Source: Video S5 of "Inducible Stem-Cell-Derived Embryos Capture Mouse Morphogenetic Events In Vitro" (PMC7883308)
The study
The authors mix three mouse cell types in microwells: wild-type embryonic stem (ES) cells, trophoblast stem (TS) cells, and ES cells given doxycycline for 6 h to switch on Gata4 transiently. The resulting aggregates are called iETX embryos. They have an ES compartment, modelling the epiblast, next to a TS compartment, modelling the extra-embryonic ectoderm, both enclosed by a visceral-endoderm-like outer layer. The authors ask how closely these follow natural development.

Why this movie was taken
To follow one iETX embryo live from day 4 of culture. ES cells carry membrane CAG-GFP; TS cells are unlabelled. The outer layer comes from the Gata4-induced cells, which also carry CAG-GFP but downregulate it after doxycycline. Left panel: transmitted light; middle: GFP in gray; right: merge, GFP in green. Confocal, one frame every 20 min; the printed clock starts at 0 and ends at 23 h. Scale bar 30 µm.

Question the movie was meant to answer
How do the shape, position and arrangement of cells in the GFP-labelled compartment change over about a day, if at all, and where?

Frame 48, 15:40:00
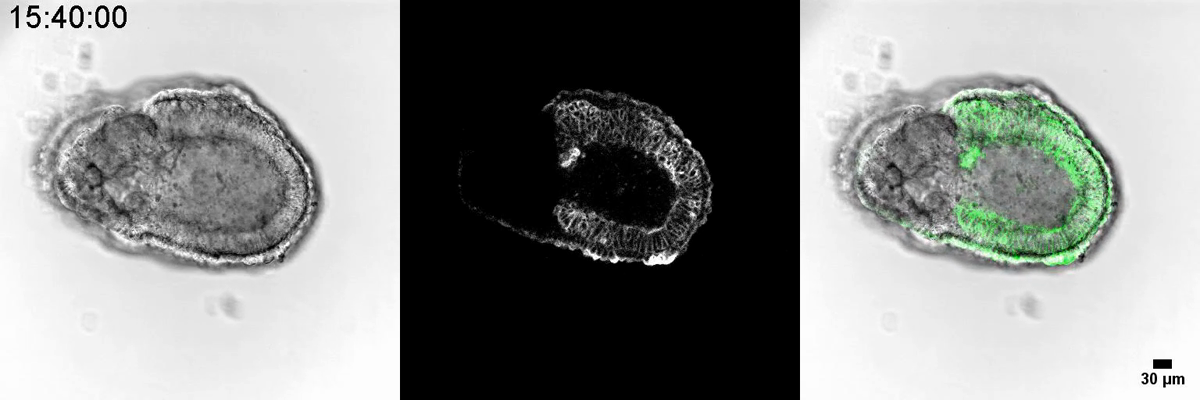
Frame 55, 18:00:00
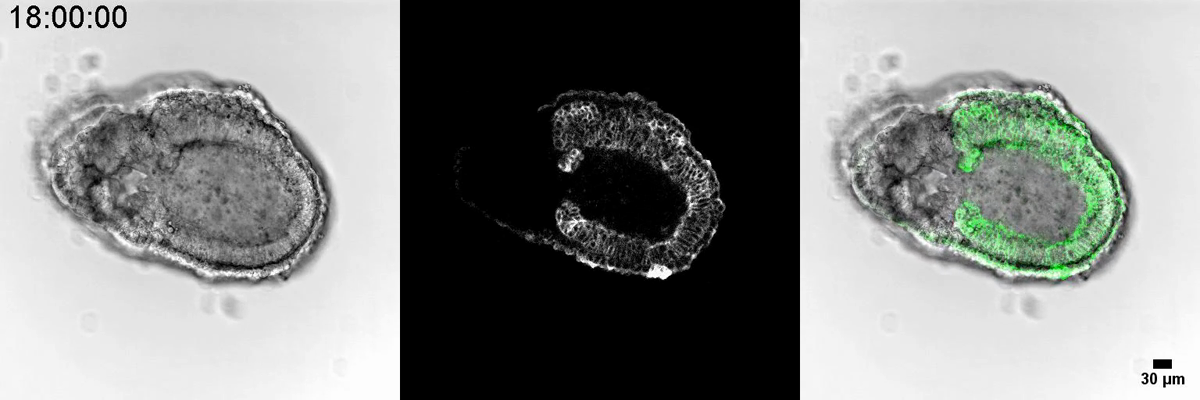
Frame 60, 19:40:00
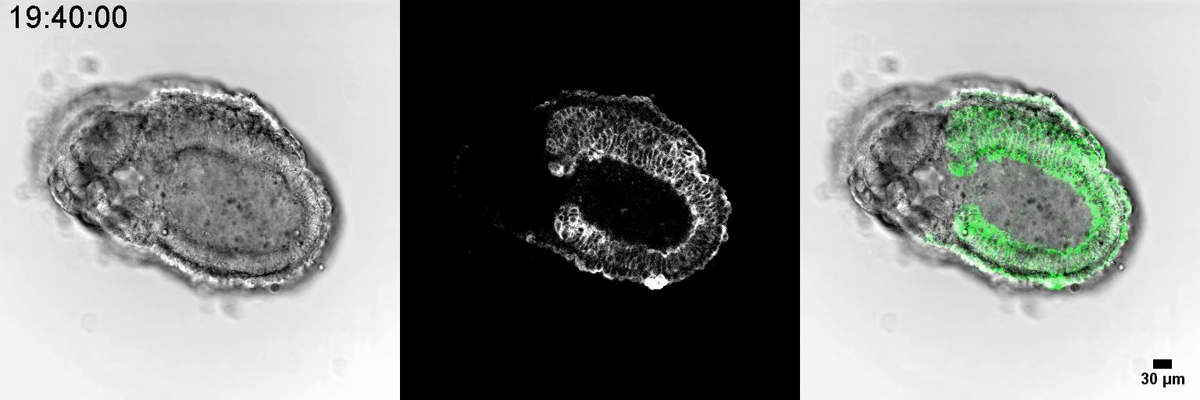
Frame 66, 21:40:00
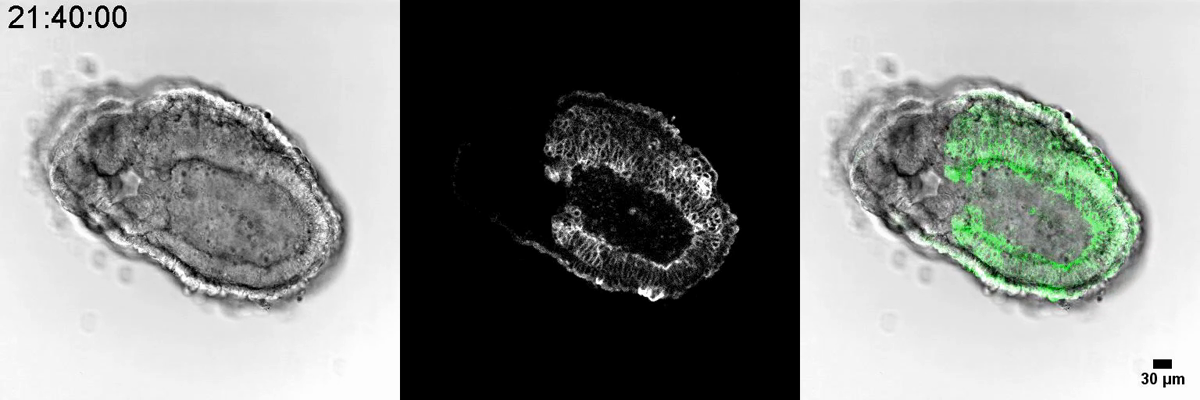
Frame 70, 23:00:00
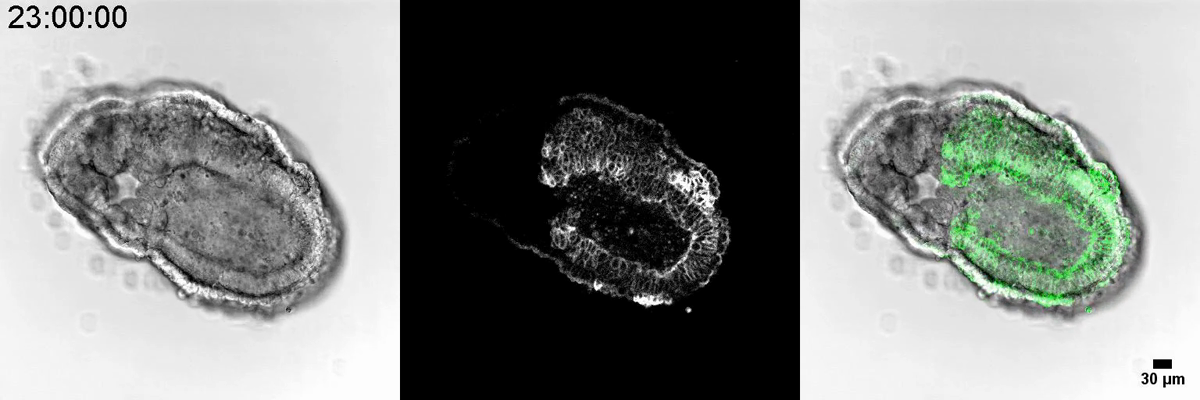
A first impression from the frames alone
One flank loses columnar order and builds a basal cell mass that extends away from the TS compartment. Seen: at 13:20 the cells here are mostly radial. By 14:20-15:00 rounded outlines are stacked basally under the outer layer, and a dark granular band marks the same place in transmitted light. The band lengthens toward the far wall, and by 23:00 this flank is about 1.7 times as thick as the other. Known: in the mouse, streak cells undergo EMT beside extra-embryonic ectoderm, and the streak extends distally. Inference: the one-sided, basal, lasting and directional change fits streak-like EMT. No single exiting cell was traced, so buckling or an oblique section remains possible.

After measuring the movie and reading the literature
One side of embryo model thickens like gastrulation
In the one mouse embryo model filmed here, one side of the inner cell wall loses its neat column layer after about 13 hours and builds a lasting cell layer beneath it, which is the gastrulation-like event the authors filmed, described and measured.

What cannot be tested comes first. This is one structure in one displayed plane, with no fate marker and no cell followed out of the wall. The other four movies show only Cerl-GFP cells and cannot serve as repeats or controls.

Within those limits the observation is real. From about 13:40 to 15:00, rounded outlines appear on the basal side of one flank at its TS end, under the outer layer, while cells next to the lumen stay radial. A granular dark band follows in transmitted light. The basal radial index falls from 0.16 to 0.02, and basal brightness from 132 to 95 before partly recovering.

The affected flank then thickens from 78 µm at frame 42 to 138 at frame 70, against 74 and 75 on the opposite flank. It is the thicker one in 24 of 24 frames from 47 on, with slopes of 8.0 and 0.4 µm/h. Thickening reaches the TS-end segments first and tip-side segments some hours later. The final ratio is 1.8-1.9, near the first reader's 1.7.

Some measurements go the other way. The same flank was already thicker in 25 of 27 frames from 20 to 46, most at 9:40-11:40, so the onset is not a clean break at 13 h; tilt or an early phase could explain that. Growth is uneven, rising in 14 of 22 steps. The distal limit in a check was capped at half the path and depends on threshold, so I claim distal spread but no speed.

The best explanation, at about 90%, is streak-like epithelial-to-mesenchymal transition. In this movie that is inference from shape and position. The paper tests it in other structures: one-sided Brachyury in 38 of 69, ruptured laminin with Brachyury/N-cadherin cells in 21 of 24, Snail-YFP EMT in 27 of 42.

The source paper reports the whole finding. Its text describes columnar cells at one side of the ES/TS boundary rounding at 13 h, moving under the outer layer and extending to the tip, with the opposite side constant. Figure 5D shows it, 5E plots both widths and 5F the streak length; Figure S5 adds earlier stills and laminin. It found comparable EMT in 6 of 13 filmed structures. The nearest other paper I opened, PMC10171865, follows single ingressing cells in natural embryos. Nothing new is left: the finding is correct, reasonably interpreted and already published in the source.

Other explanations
1. Oblique section or focus drift as the main cause, about 5%. For: one displayed plane, and an earlier transient asymmetry. Against: 24 of 24 later frames go the same way, the opposite flank slope is near zero, and texture changes in transmitted light. It may well affect absolute thickness and the early asymmetry. Untested, as the published movie has no z-stack.
2. Buckling of an intact epithelium, about 2%. For: the lumen narrows and the outer contour dips beside the bright basal patch. Against: I see no second apical surface or cleft; rounded cells lie under a continuous apical layer. No laminin stain here.
3. Local proliferation or pseudostratification without EMT, about 3%. For: growth must contribute; divisions were not counted. Against: it does not by itself predict rounded basal cells beneath a retained columnar layer.

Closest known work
PMC7883308 (source, opened): same movie, observation, interpretation and plots; my measurements are independent but add nothing new. PMC10171865 (opened in passages): 3D live imaging of cell ingression at the natural mouse streak, with apical constriction; same process, with single cells followed, which this movie lacks. PMC6450669 and PMC4029171 (abstract openings only): mouse mesoderm leaving the streak live, and chick ingression. Left as new: nothing.

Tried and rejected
First lumen segmentation failed on speckle and was replaced. Radial thickness is inflated by oblique rays, so shortest distance was used. The front position of a check was withdrawn as a speed estimate: it was capped at half the path, and uncapped versions give threshold-dependent slopes of 21, 106 and 85 µm/h contaminated by the far corner. My earlier statement that the shortest-distance measure shows no early asymmetry was wrong: it had not covered frames before 38. Single-cell tracking was not attempted, at 20 min in one plane.

